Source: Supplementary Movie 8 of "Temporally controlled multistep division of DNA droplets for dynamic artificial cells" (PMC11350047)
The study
No living cells are filmed. Y-shaped DNA nanostructures of three kinds (A, B, C) stick together into droplets, held in one mixed droplet by two DNA linkers, one joining A to B and one joining A to C. Single-stranded DNA "triggers" can cut each linker. Inhibitor RNAs (microRNA sequences) bind the triggers and block them; the enzyme RNase H degrades the bound RNA. The authors test how these reactions affect droplet behaviour.

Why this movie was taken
It is one of five RNA conditions. Inhibitor RNA is 1.25 times the trigger amount for the A-B linker and 0.75 times for the A-C linker; RNase H is 0.25 U/µL. Single merged panel, spinning-disk confocal, 63 °C. Green is A (6-FAM), blue is B (Alexa 405); red is presumably C (Cy3; colour assignment inferred). Printed clock (h:min:s) runs from 00:23:13 to 02:08:49; its zero point is not stated. Scale bar 20 µm.

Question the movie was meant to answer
Do the three components stay mixed or separate over time, and if they separate, which, when and in what order?

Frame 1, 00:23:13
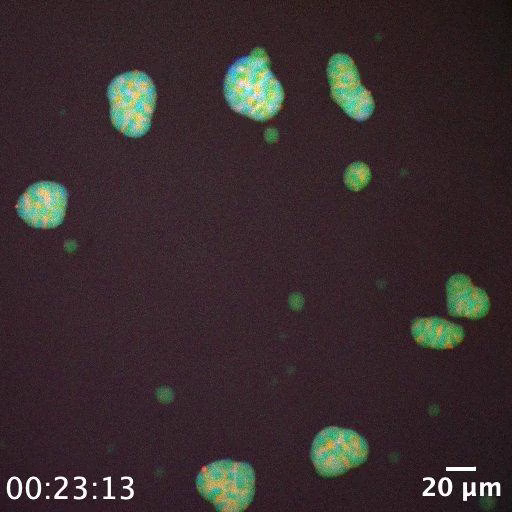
These droplets are DNA condensates: Y-shaped nanostructures A, B and C pair through sticky ends into liquid-like networks. The A-B and A-C linkers hold all three kinds together, so A is the shared partner, and cutting a linker should let B or C demix from A. Trigger strands do the cutting, inhibitor RNAs hold them back, and RNase H frees them by degrading the bound RNA. At 0.75 times the trigger, the A-C inhibitor leaves about a quarter of that trigger free from the start. At 1.25 times, the A-B inhibitor should block all of its trigger until RNase H has removed the excess. The movie tests whether this imbalance sets an order, predicting C first and B later.

The droplets are no longer evenly mixed: C (if the inferred label is right) is concentrated in many micrometre-scale patches, with a few C-rich spots at droplet edges. A runs through patches and surroundings alike, about as bright in the C-rich parts as outside, while B is somewhat thinner in the patches of several droplets. B and C have no linker to each other, so they may sort apart while A still bridges both. Patchiness alone therefore does not show that A-C links are cut, and the starting state was not filmed. Small droplets are mainly A, perhaps formed with unequal composition. Lobed outlines suggest droplets that have fused or are in contact and are relaxing slowly.

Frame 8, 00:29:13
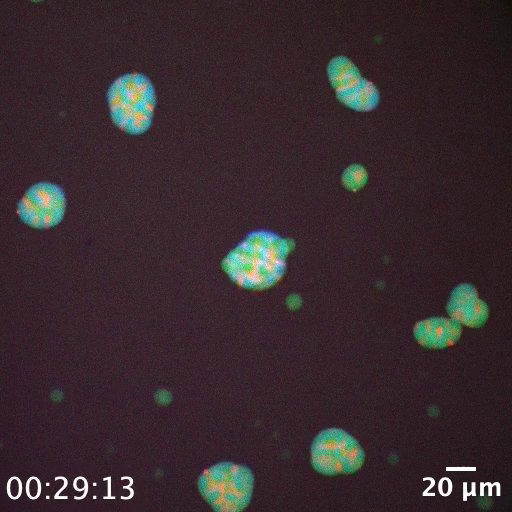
C is gathering into fewer, larger patches, and so far it is B rather than A that is being squeezed out of them. In most large droplets the many fine C patches of six minutes ago have coarsened and sharpened, and B inside several has fallen to roughly three-quarters to nine-tenths of its level outside. A stays about even across patch and matrix. This is what liquid domains do when two unlinked partners, B and C, share a linked third: patches merge or exchange material, reducing costly interface. A-C cleavage may already be under way, but A leaving C, its clearest sign, is not yet visible. Droplets with indented or lobed outlines are also rounding, so their networks still flow.

The drifting droplet is an exception. It has A-rich and B-rich regions as well as C patches, and keeps a B-rich margin, perhaps because it started with excess B or too few A-B linkers. It picked up a small A-rich droplet early on, which remains a bud rather than mixing in, while its older A-rich bud is flattening into the body. On the right, two droplets have come into contact without visibly fusing.

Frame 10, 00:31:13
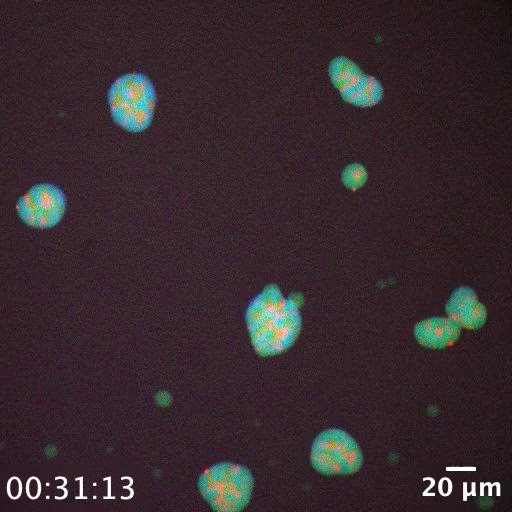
The drifting droplet has picked up a second small, A-rich droplet. The small one stayed where it was, so it is probably stuck to the glass, and the large droplet came down onto it with the flow, slowed and turned around the contact. The bud it captured earlier, now at its top, has broadened at the base and carries more B signal, so adhesion is giving way to slow fusion. The older bud persists as a blunt corner on the opposite side.

As this droplet slows, its B-rich margin fades and its interior looks more like its neighbours', so the B excess I proposed may have been largely channel offset during motion; it is weak evidence for early A-B separation.

Elsewhere, the two-lobed droplet is still filling in its waist, while C patches have barely changed beyond slight merging. A and B still overlap around them, consistent with A-B linkers remaining largely intact. The touching droplets on the right remain unfused.

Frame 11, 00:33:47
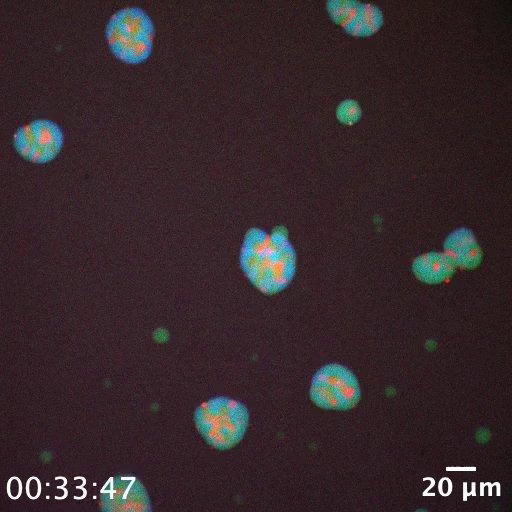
C is now beginning to part from A as well as from B. Until now A was about as bright in C patches as outside; in most droplets it has started to dip where C is brightest, by up to roughly a sixth, while C contrast keeps rising. This is the first sign in the movie that fits A-C links being cut, although signal alone cannot measure cleavage. In the droplet at lower centre, scattered C patches have joined into a diagonal band with a bright end, and the left-hand droplet has gathered much of its C into one compact patch. Many patches still carry considerable A signal with little B, so C is not yet free of A; overlap in depth could look similar. Outside them, A and B remain together, with no clear sign of A-B separation.

The composite droplet has rounded at its older corner, and the first captured bud is now a broad, B-bearing shoulder. The second remains A-rich, perched on the body, with C in the cleft between. This whole droplet has rotated, and the second bud has shifted about 10 µm relative to its neighbours, which weakens my idea that it was stuck to the glass.

The right-hand pair stays in contact without mixing, with C at the junction.

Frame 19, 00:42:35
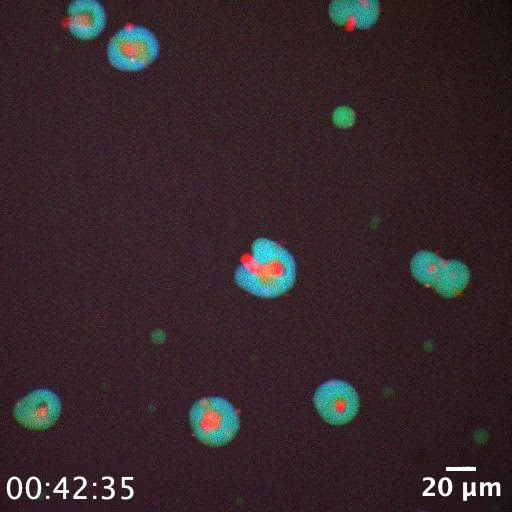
C is now separating from A as a nearly pure phase, while A and B stay together: the A-B matrix has lost most of its scattered C patches and looks more uniform. In the two lower droplets, C has gathered into one compact core. In the central droplet, C filled the cleft between the buds and then bulged out as a lobe with little A or B signal; a droplet at the top edge also extrudes C. C that reaches the surface can apparently leave, whereas enclosed C remains trapped.

Extrusion appeared over only the last few minutes, probably once enough A-C links were cut, perhaps helped by RNase H freeing more trigger. Some cores still carry A without B, so residual A-C links or depth overlap remain possible. The droplet swept downstream along the left has a dark pocket beside its core, perhaps solvent where C is detaching.

The right-hand pair has begun fusing through a broad neck, so the A-B network remains fluid.

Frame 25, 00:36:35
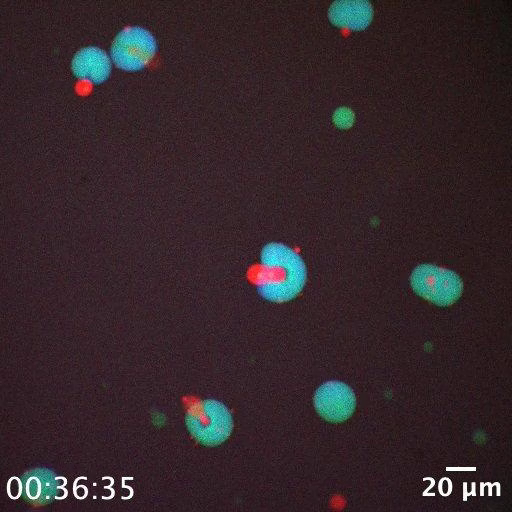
C is now leaving the droplets whole, while A and B stay together in the bodies left behind. The lower-right droplet expelled its core within about two frames: a nearly pure C sphere appeared outside and drifted off, and the small dark pocket left behind closed. This corrects my view that enclosed C stays trapped, though its exit could have been open above or below the focal plane. At upper left, C slid from the interior to a ball barely touching its now-rounded host. The central and lower-middle droplets are mid-extrusion, their A-B matrix curled around emerging C.

With few A-C links left, C probably wets A-B poorly, so surface tension rounds both phases and drives them apart. The right-hand pair has relaxed to an oval with small C patches remaining, so timing varies between droplets.

The printed clock jumps back from 45:35 to 35:35 while motion continues smoothly. The eleven labels since 37:35 form one unbroken set of one-minute times printed in the wrong order; restored, this frame falls at about 45:35, and the core left at about 42:35.

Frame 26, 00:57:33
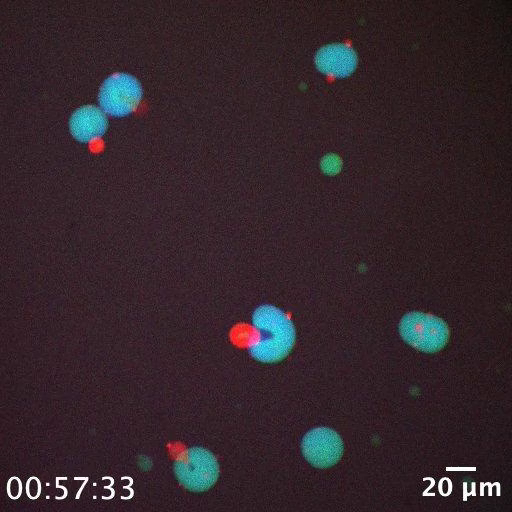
C is finishing its exit while A and B remain one phase. In the central droplet, the C rod has withdrawn from the blind end of its cleft and rounded into a ball at the mouth. The A-B body still curls around the emptied space. C probably pulls out because, with few A-C links left, it lowers its surface energy by becoming a sphere and shedding contact with A-B. The cleft lags, perhaps because the larger A-B body flows more slowly. Solvent probably fills it; the faint B signal there may come from out-of-focus matrix. The lower-left droplet has likewise lost its inner C, leaving a small dark pore.

The C ball keeps a faint A-bearing centre, so some A may remain with C. The right-hand oval still holds C patches, and upper-left C stays attached. No droplet shows A-B demixing.

The printed gap is 21 minutes, but change this modest fits a real gap of only about two minutes, so the label is probably another misordered one.

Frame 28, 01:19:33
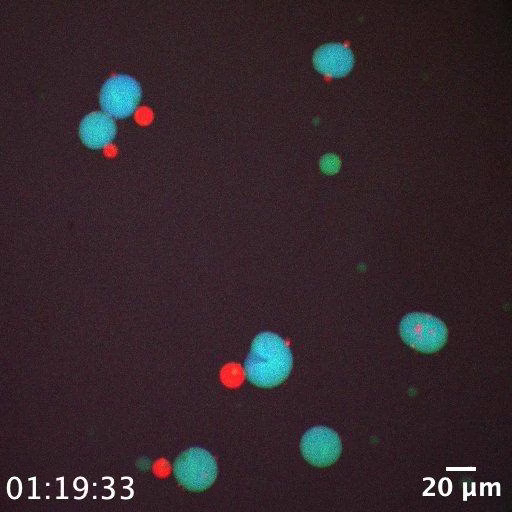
The first stage of sorting is nearly complete: most visible C now forms separate spheres, while A and B remain together. In the first half of the interval, the central C ball left the cleft and rounded up, and the lower-left C moved off its host's edge to sit beside it. Both now meet A-B at little more than a point, supporting weak wetting once A-C links are cut. At upper left, a second C ball has come into focus, so its brightening need not mean more C.

The A-B bodies are relaxing more slowly. The lower-left pore has closed, and the central cleft is shallower, its mouth bridged by matrix that looks richer in B than A. That could be early A-B sorting, but overlap in depth is likelier because other bodies show no such division. Probably the A-B trigger is still largely inhibited.

The right-hand oval keeps its small C patches, perhaps because they have not merged or reached the surface. A small A-bearing inclusion persists in the central C ball.

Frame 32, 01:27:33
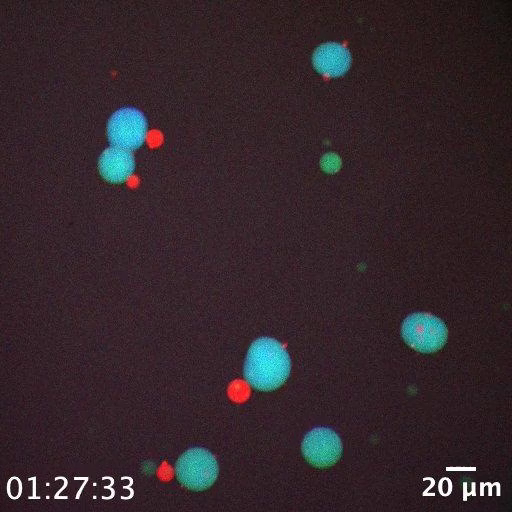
The A-B phase is healing after losing C, with no sign yet that A and B are separating. In the central droplet, the C ball first slid around the surface while the cleft stayed open, then the cleft faded and closed over the last few frames. The A-B linkers therefore probably still hold a cohesive network that can flow and reseal. The B-richer bridge has gone too, which favours depth overlap over early sorting. The faint B and A fringes on opposite edges of several droplets look like channel offset.

C still clings weakly. At upper left, the A-B pair moved abruptly near the end and carried both C balls along, so some adhesion remains despite the small contacts. A tiny C speck stayed behind, so it was at most loosely attached. The pair's centres have drawn closer, perhaps the start of fusion. The lower-left C ball gained a small C bud that has not yet merged. The right-hand oval still holds its C patches.

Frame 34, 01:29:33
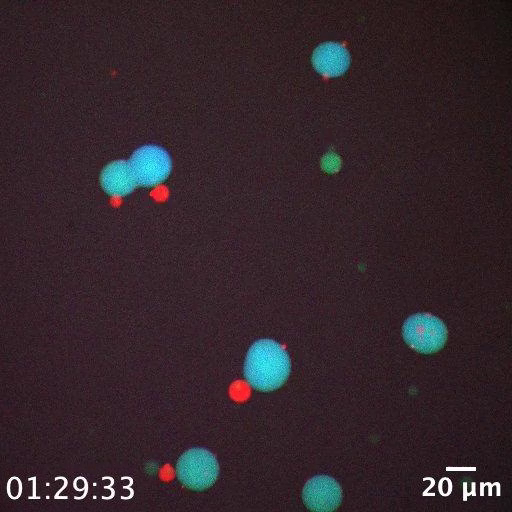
The A-B network still behaves as a cohesive fluid, and A and B show no separation. The upper-left pair is now clearly fusing: its neck has broadened and the two centres have moved slightly closer, supporting the earlier hint. The larger member stays richer in B and the smaller richer in A, so their contents have hardly mixed across the neck.

Meanwhile, this assembly pivots by roughly 50°, and both C balls turn with their hosts instead of sliding or detaching. Residual A-C links or nonspecific sticking could hold these small contacts. The lowest A-B droplet also moves about 30 µm while most others stay put, so flow probably shifts only loosely held droplets.

The C phase remains fluid too: the bud on the lower-left C ball is being absorbed, as surface tension would drive. The central A-B body continues to smooth its old shoulder. The right-hand oval retains C patches, so sorting remains incomplete, and release of A-B trigger has not yet had a visible effect.

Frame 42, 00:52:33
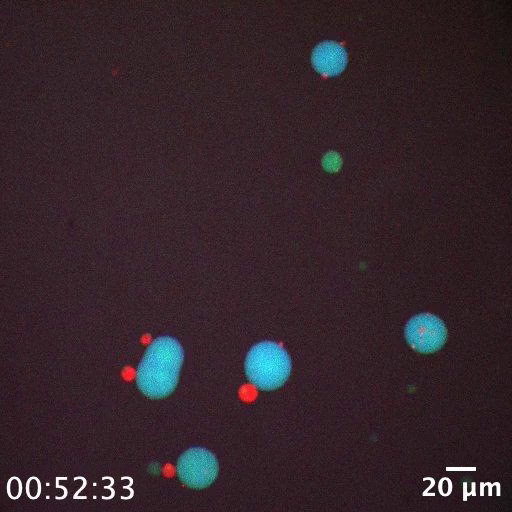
The A-B phase is relaxing toward spheres and still shows no A-B separation. The fusing pair fills in its waist, passing from two clear lobes to a capsule. Its A-rich/B-rich contrast has mostly faded, so the contents may be mixing, though much of the original difference could have been channel offset or depth. The central droplet has lost its egg shape, and the right-hand oval is nearly round. All this suggests that intact A-B linkers still hold a network able to flow, with its trigger still largely inhibited.

The C phase behaves as a liquid too: buds on two C balls have been absorbed. The C balls are also shrinking, the central one from about 15 to 12.5 µm with its brightness unchanged, so C is probably dissolving slowly, although a focal plane moving off their centres could contribute. Both balls stay with the fusing pair as it turns and is carried about 130 µm, so weak adhesion persists, although the smaller now barely touches. C patches remain inside the right-hand droplet.

The clock falls from 01:30:33 to 00:47:33 amid continuous motion. As before, the labels look like one-minute times printed out of order; restored, this interval lasts about seven minutes.

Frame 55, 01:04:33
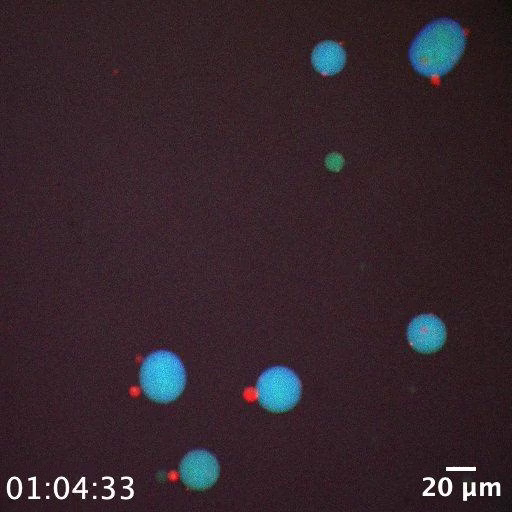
The A-B phase is completing its fusion as one cohesive liquid. Over about 11 minutes, the fused pair loses its waist and goes from a capsule to a nearly round droplet about 32 µm across, with A and B overlapping throughout. Surface tension is drawing in a viscous network that probably rearranges as sticky ends break and re-form, so most A-B linkers are probably still intact.

Weak C adhesion persists. The central A-B body rolls partway around its C ball, which barely moves, so their contact can hinge or slide without breaking; the ball may be held to the glass. C balls keep shrinking, the central one from 12.5 to about 10 µm while its A-B host changes little, which fits slow dissolution of C, though a focus shift remains possible.

A large droplet drifts in with C at its edge and some still inside. Its B-rich rim encircles an A-richer interior, which simple sideways channel offset cannot fully explain. Early A-B sorting is possible, but depth-dependent focus or unequal composition could look alike, and its neighbours show no division.

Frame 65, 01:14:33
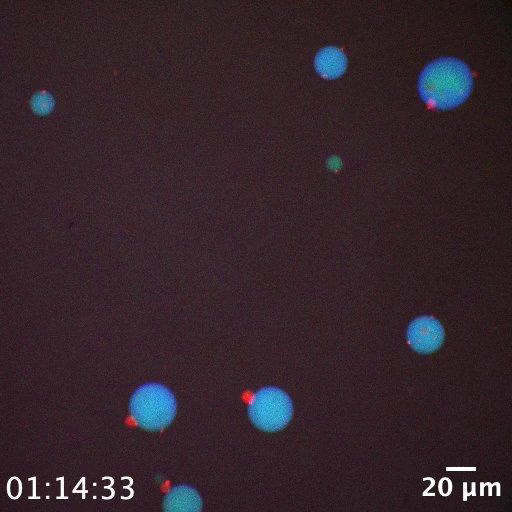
The A-B bodies are still relaxing as cohesive liquids, and most show no A-B demixing. The fused droplet and the large upper-right newcomer both go from oval to nearly round, as surface tension would drive.

The newcomer remains the best candidate for early A-B sorting: its B-rich rim persists around nearly the whole edge as it rounds, enclosing an A-richer interior. B extends about 2 µm beyond A all round, against about half a micrometre in the fused droplet, which is almost as large, so size alone does not explain it. Unequal composition or focal depth still could. Several other bodies look relatively poorer in A, which could mean A loss, but 6-FAM bleaching or focus is equally plausible.

The C phase still flows and merges. The fused droplet's smaller, faint C ball moves down beside the larger one mid-interval, and within a frame or two the two probably coalesce into a single ball with a small bud. That ball then moves with its host in the late shift, so C stays weakly attached. The newcomer's C ball now overlaps the B rim, probably in depth. The small A-rich droplet shrinks and dims, consistent with slow dissolution or defocus.

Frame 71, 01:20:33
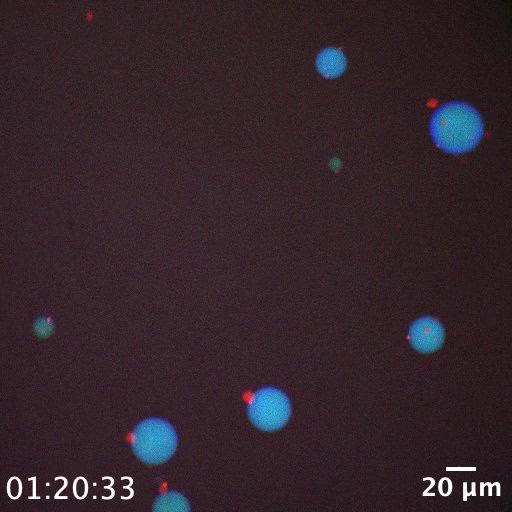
The A-B phase still behaves as one liquid, and no second phase separates from it. The clearest event is the large newcomer leaving its C ball behind. The ball hardly moves, probably held to the glass, while the A-B body travels about 30 µm past it. A smaller C spot and an inner patch show the body turning roughly 30-40°, less than pure rolling would give, so the contact also slips. The ball finally clears the rim and loses its overlying B signal, confirming overlap in depth. With few A-C links left, C probably sticks too weakly to resist the flow.

The newcomer's B rim persists, but its A-rich centre looks more even. Progressive A-B sorting should sharpen that contrast, so the case for it weakens.

The fused droplet keeps its C ball as both shift and turn, so adhesion varies. The small A-rich droplet continues to dim and shrink, and the droplet carried down the left side does too. Slow dissolution is possible, but focus and bleaching remain alternatives.

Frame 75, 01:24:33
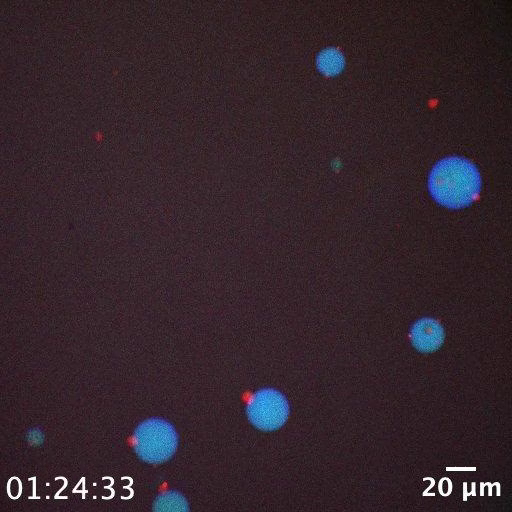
The A-B phase still moves and rounds as one cohesive liquid, with no second phase splitting off. The newcomer travels almost 40 µm farther while its former C ball stays put, confirming complete detachment and supporting an anchored ball. Another C ball appears at the newcomer's lower edge within the first minute; whether it was captured or rotated into focus is unclear. As the body resumes moving, this ball follows but lags and shifts around the surface, finally overlapping the rim. C can therefore stick weakly enough to slide, probably through few remaining links or nonspecific contact.

The newcomer's B rim persists, but its A-rich centre fades further, again arguing against progressive A-B sorting. The droplet carried down the left side tumbles: its C spot moves across and past the edge, then disappears, either detached or out of focus.

That droplet and the small A-rich one shrink again, and several larger bodies look slightly smaller. Slow melting at 63 °C is possible, but a focus shift could do the same.

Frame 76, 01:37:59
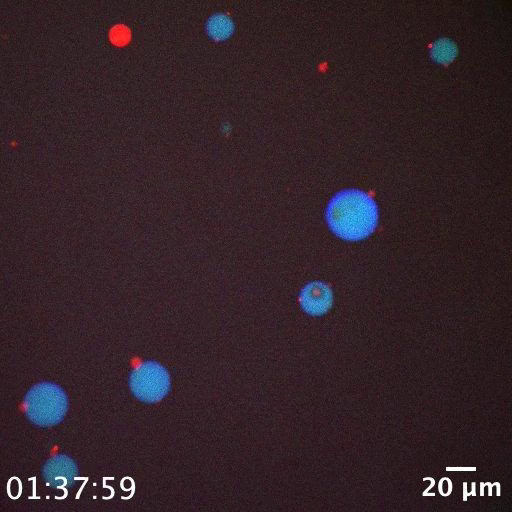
The system is now clearing its last trapped C, while A and B remain one phase. In the right-hand droplet, the inner C patch now sits in a wider A- and B-poor halo. The matrix probably holds a solvent pocket there as C loses its wetting contact, resembling the pocket seen before an earlier expulsion. C shrinking inside its cavity, or lying mostly out of focus, could look similar. The newcomer also has a B-poor patch inside, with little clear C signal.

Most droplets shift together, so that displacement reflects the stage or field. The newcomer moves almost 50 µm relative to them, leaving its former C ball among the stationary objects. Its edge now carries C in a new position, by rotation or sliding of the old ball, or by a fresh one coming into focus.

A C sphere about 15 µm across has entered with almost no A or B signal, showing how completely C can sort. The fused and central A-B bodies are dimmer but the newcomer is brighter; since all changed place in the field, uneven illumination or focus probably explains this better than loss of material. B-linker cleavage has no clear visible effect yet.

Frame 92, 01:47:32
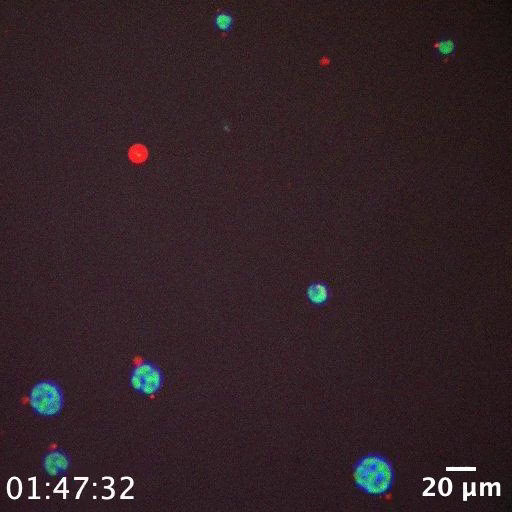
The second stage of sorting has begun: B is separating from A inside almost every A-B droplet, well after most C had left. Fine A-rich and B-rich mottling appears throughout the interiors, then coarsens into an A-rich network with fewer, larger B patches and a B-rich rim. This fits RNase H having removed the excess inhibitor and freed A-B trigger, which cut enough linkers to make the mixture unstable. Droplets from about 13 to 30 µm across, the newcomer included, lose their A-B overlap within about two minutes of each other. Such near-simultaneous onset points to a shared change in solution rather than slow trigger entry, which should delay large droplets. Small ones only finish sooner, having shorter distances to sort over.

The newcomer gains no lead from its old B rim. Its C-containing pocket reaches the edge and closes, while the right-hand droplet's pocket contracts.

A-B bodies shrink, the right-hand one from about 22 to 14 µm, far more than the C sphere (15 to 13 µm). B loss or network melting is likely, though focus may contribute. The clock falls from 01:45:59 to 01:32:59 amid continuous coarsening; with the labels put back in order, mottling first shows near 01:37-01:39.

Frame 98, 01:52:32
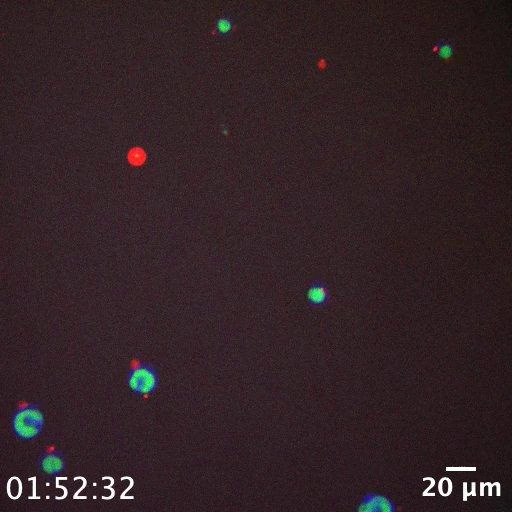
A is sorting itself from B by coarsening, and the A-rich phase is becoming continuous and cleaner. In the droplet beside the lower-left pair, several B patches merge until one central B pocket sits inside an A-rich ring. Its larger neighbour goes further over about five minutes: fine mottling becomes a single pocket, which then seems to open to the B-rich rim, leaving A curled around it. Smaller droplets have already lost most of their mottling and look like A cores with a B fringe, as expected when domains have less distance to travel. Continued A-B cleavage probably raises the cost of the A-B interface, favouring merging and expulsion.

Unlike C, expelled B has not formed separate balls; it may be wetting A as a thin shell or dissolving, though channel offset exaggerates the fringe. The A-B bodies shrink slightly again, consistent with B loss but also with defocus. C balls still cling: one swings around with its host as the droplet moves.

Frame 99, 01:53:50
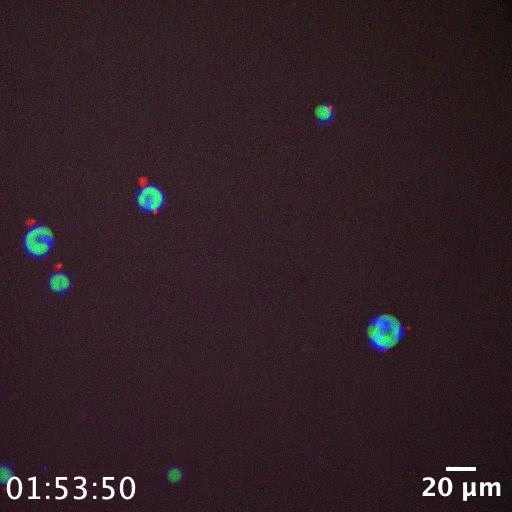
B is now draining out of the A-rich phase through openings to the surface. In the larger lower-left droplet, the B pocket meets the rim through a wide mouth, leaving A as a clear C-shaped body with B filling the gap. Its neighbour above is probably starting the same step: its enclosed pocket now stretches toward the lower edge, thinning the A ring there. Continued A-B cleavage probably makes the A-B interface costlier, so merging pockets with the rim saves energy. This supports the earlier suggestion that the first pocket was opening.

The large right-hand droplet, now fully in view, still has a B-rich centre, several A-rich patches and B bulges at its edge. It looks less sorted, as expected if its domains must travel farther.

The droplets moved together by about 120 µm, so that is stage or bulk movement, and the C balls kept their places beside their hosts. The B fringe changes its balance between upper and lower sides, so channel offset contributes, but B now reaches some 1-4 µm beyond A on every side of the lower-left droplets. Expelled B is therefore mostly still there, coating A as a shell.

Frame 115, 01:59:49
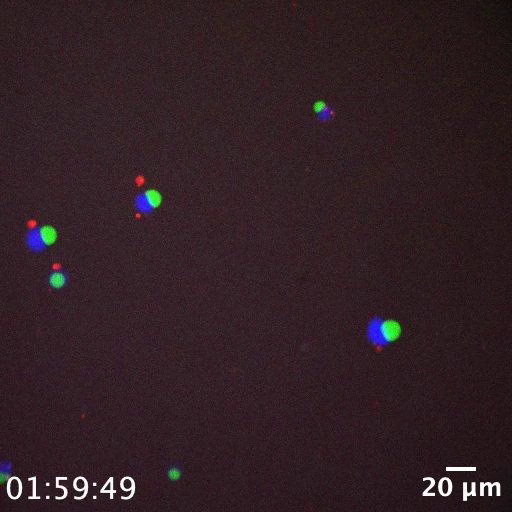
The second sorting stage is reaching its end: A and B now sit side by side as two-lobed Janus bodies, each lobe nearly pure. The small upper-right droplet split into lobes first, within a few minutes. In the lower-left droplet, the C-shaped A body then closed its mouth and rounded up, while B gathered on one side. Its upper neighbour followed, then the large right-hand droplet, whose several B bulges merged into one lobe last, as expected if larger distances slow sorting. As more A-B linkers are cut, B probably wets A less well, so a surrounding B layer retracts into a cap. The contact remains broad, so some links may persist, and overlap in depth may have faded as lobes turned sideways. Substantial B remained as liquid, so it had not simply dissolved.

The smallest lower-left droplet still shows overlapping A and B, perhaps stacked in depth. As the upper neighbour turns and shifts, it pulls away from its larger C ball, so that weak adhesion has given way, but its small C bead stays with it against the B lobe. The clock again jumps back; with this run's labels put in order, the frame falls near 02:08:49, about 15 minutes after the previous one.

